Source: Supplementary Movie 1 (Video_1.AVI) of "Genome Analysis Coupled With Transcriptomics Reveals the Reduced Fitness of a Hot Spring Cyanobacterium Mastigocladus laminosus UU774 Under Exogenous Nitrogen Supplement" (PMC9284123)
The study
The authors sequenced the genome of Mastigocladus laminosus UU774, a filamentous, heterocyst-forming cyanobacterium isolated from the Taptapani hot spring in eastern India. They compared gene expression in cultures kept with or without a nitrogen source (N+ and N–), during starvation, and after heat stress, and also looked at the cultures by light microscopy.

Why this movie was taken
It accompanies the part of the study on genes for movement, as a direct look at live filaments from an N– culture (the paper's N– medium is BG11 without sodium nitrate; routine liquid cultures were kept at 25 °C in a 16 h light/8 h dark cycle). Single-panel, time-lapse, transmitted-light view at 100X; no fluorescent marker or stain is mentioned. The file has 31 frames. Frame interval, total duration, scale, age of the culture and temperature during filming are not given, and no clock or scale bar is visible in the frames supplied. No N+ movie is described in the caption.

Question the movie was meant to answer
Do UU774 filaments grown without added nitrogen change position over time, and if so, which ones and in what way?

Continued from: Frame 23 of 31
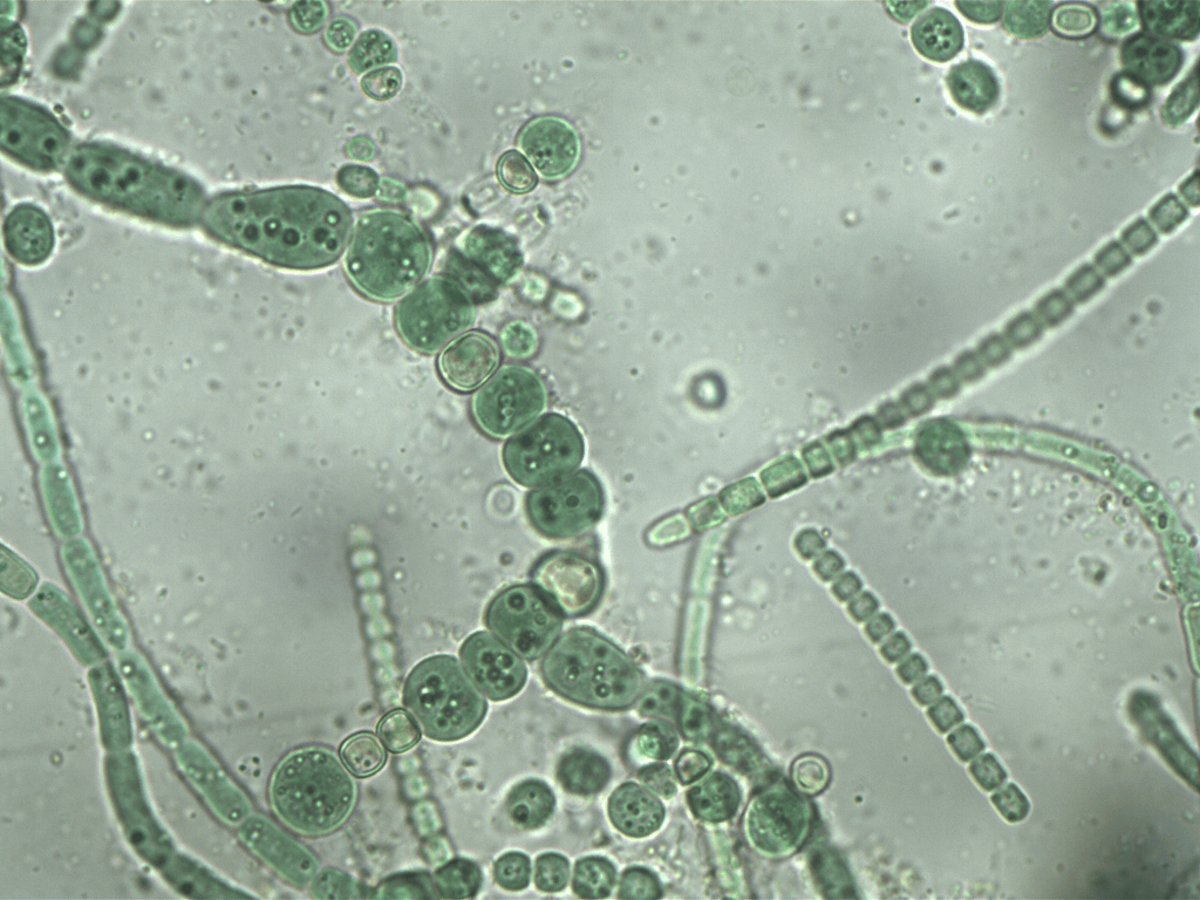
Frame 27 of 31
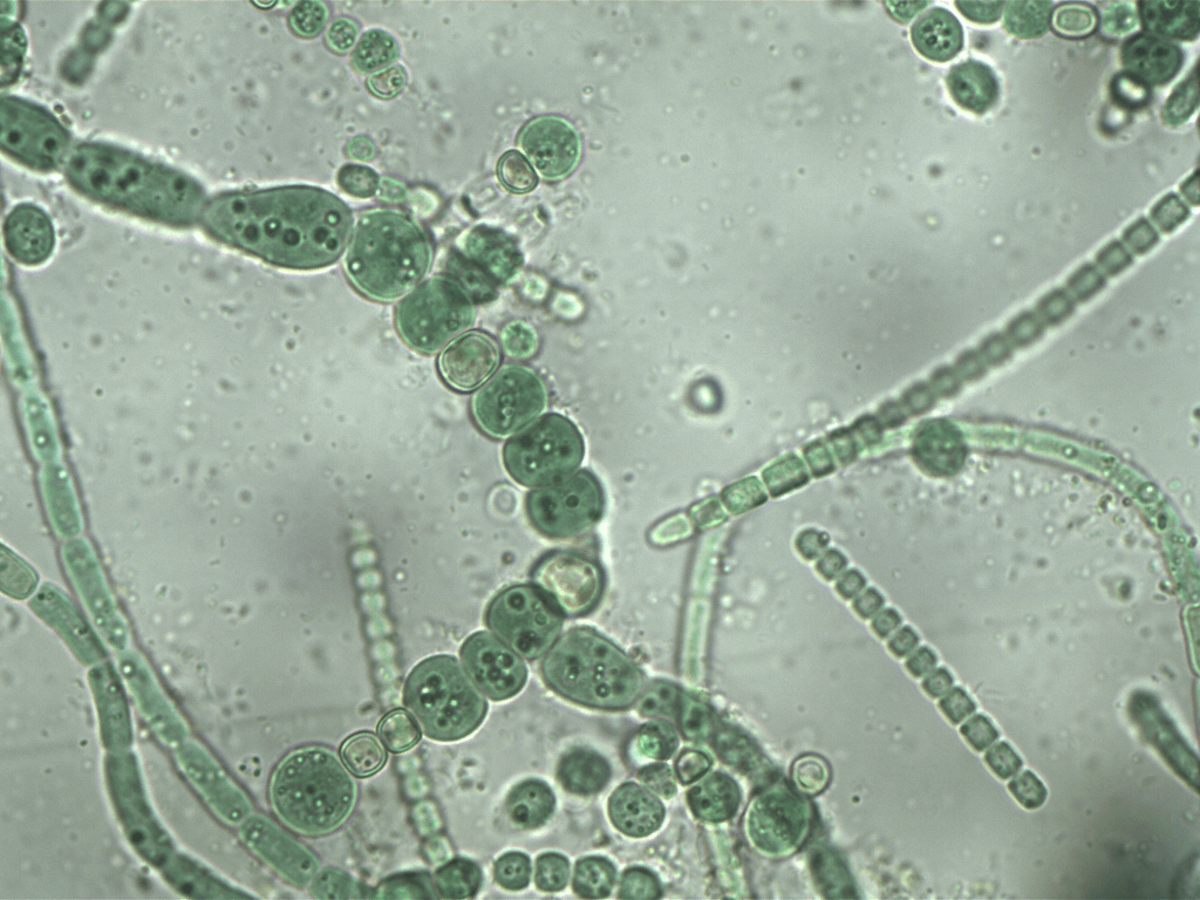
The long chain has nearly stalled: its tail and the long cells near its tail advance by less than about a tenth of a cell. It stays lined up along the curved filament and its sideways jitter has nearly vanished as well, which fits adhesion or drag there holding it, although a drop in propulsion or an obstacle at its unseen front remains possible.

The short chain swings rather than glides. Its free lower end moves sideways by about three-quarters of a cell, mostly in one early step, while the end with the granule stays nearly in place and lengthwise progress is negligible. Probably that end is loosely held by slime while the rest is pushed. A loose clump drifts partly the same way, and two free chains near the wide filament's far side also shift slightly, so weak flow could be pushing it.

The granule slips back over the end cell during that step. This excursion fits rocking or a loosely held particle as well as axial rolling. Overall, this interval adds no evidence that the short chain propels itself.

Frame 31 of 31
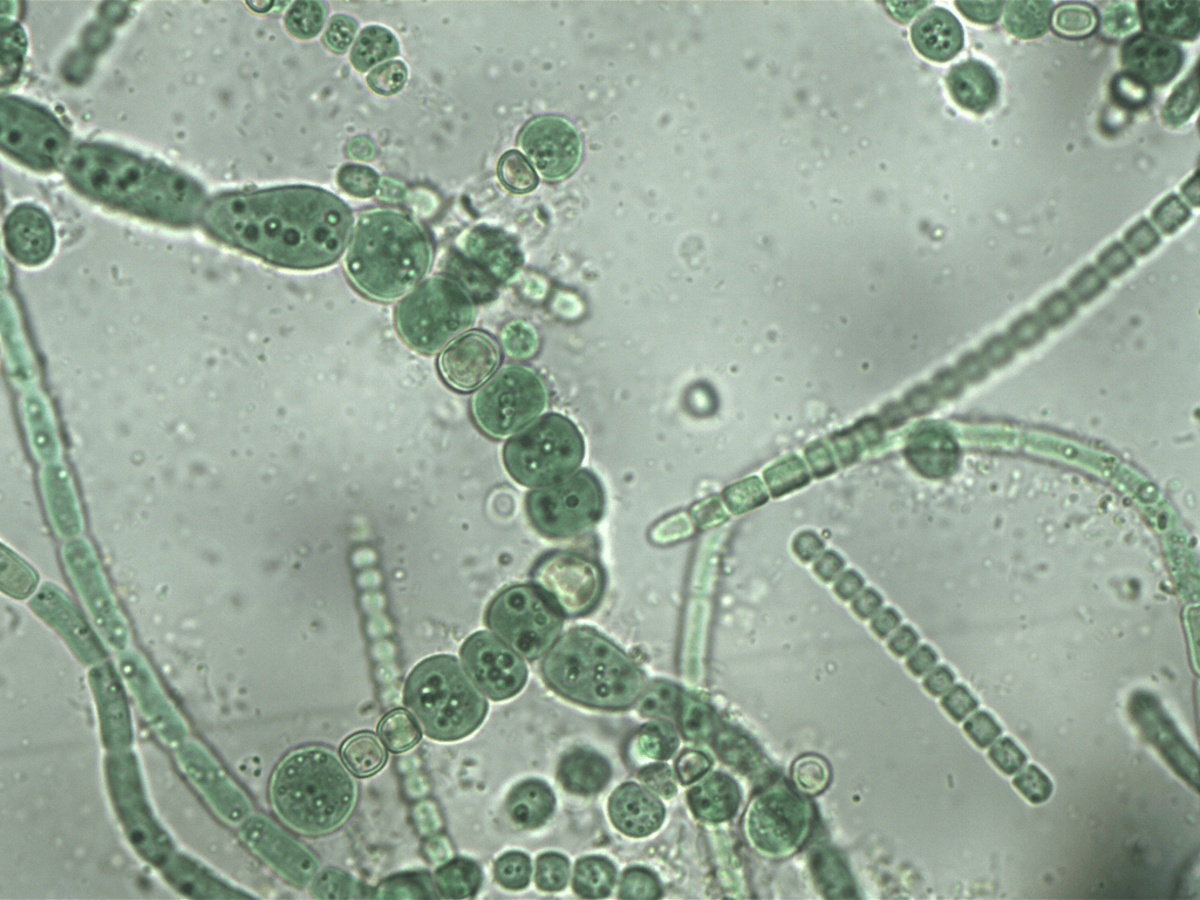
The long chain has now stopped: its tail and the long cells near its tail hold their places, while the part farther forward sways slightly sideways. That pattern fits a chain held where its rear lies along the curved filament, though an unseen obstacle or lost propulsion could also explain the stop, and nothing shows a reversal.

The short chain pivots by about a fifth of a cell, its two ends moving in roughly opposite directions, with no clear lengthwise progress. Its granule moves slightly outward again, which fits a loosely held particle. A nearby clump drifts out and partly back, so local fluid movement could account for this pivot.

The round cell on the curved filament creeps about an eighth of its width although the chain is still, and the small round body shifts similarly. This weakens my suggestion that the chain nudged it.

Across the movie, the long chain gives the strong evidence for gliding, early on and again when it alone regained lengthwise movement before settling; the short chain's propulsion remains uncertain. The wide, heterocyst-bearing filaments stay put. Without an N+ comparison, the movie cannot link motility to nitrogen deprivation.

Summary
The culture holds at least two kinds of filament: wide ones with granule-filled vegetative cells and pale, thick-walled probable heterocysts, and narrow chains of small, uniform cells resembling hormogonia. M. laminosus is known to form hormogonia, and its narrow cells grow round with age (PMC5812504). In related Nostoc, hormogonia glide using type IV pili and secreted polysaccharide (PMC6495340), which this movie cannot show.

The long chain travelled about ten cell lengths along its axis, averaging one per frame in frames 1–8. It slowed to a near halt by frame 13, recovered to about a third of a cell per frame in several steps of frames 14–21, then swung onto the curved filament at frame 22 and stopped within about two frames. Adhesion, an unseen obstacle or lost propulsion could explain the stop.

The short chain left the curved filament, moving two to three cell lengths, mostly in frames 1–12. Its pivot later reversed, and weak flow may have contributed. The wide filaments held position, as did the third chain apart from a brief flexing of its free end as the long chain left it, arguing against uniform flow. Elapsed time is unknown, so neither speed nor true deceleration can be measured.

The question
Partly answered. Yes, some filaments in this N– culture change position. The long narrow chain gives the clearest case: frames 1–8 show sustained axial travel past stationary wide filaments, and frames 14–21 show it regaining axial movement while the short chain hardly slips lengthwise. The short chain moves lengthwise, mainly in frames 1–12, but active gliding is only likely; its swings in frames 23–31 could be passive. The third chain does not travel, so narrow form alone does not predict movement. Wide filaments remain in place. Two free chains beyond the wide filament also shift: one ending in a probable heterocyst moves by under one cell, mostly in frames 1–12, and a beaded one comes into view and moves largely sideways, so both are perhaps drifting. One view without N+ cannot show that nitrogen deprivation causes motility.

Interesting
1. The long chain stopped just after its rear swung onto the curved filament, and its sideways jitter there nearly vanished too. Shared slime may grip gliding chains and help filaments aggregate. Confidence is low: the short chain, a round cell and a clump jumped in the same step, so a local disturbance may have pressed the chain down. Timed recordings of chains with and without contact, plus polysaccharide staining, would test this.

2. The round cell on the curved filament is probably not part of it. It moved across that filament by nearly half its own width while the filament kept its course. It could be a detached vegetative cell or a resting cell; I am fairly confident it is separate, not of its type. Focal stacks and following it after transfer to fresh medium would help.

3. The long chain has a tapered tail cell, visible in the open by frame 4, and several cells about one and a half times as long as the rest: one near the front and at least two near the tail. Taper is typical of Nostoc hormogonium ends (PMC6495340); the long cells may be delayed in division. Function is a guess. Division-site labelling, pilus labelling and tracking through reversals would test whether either feature relates to polarity.

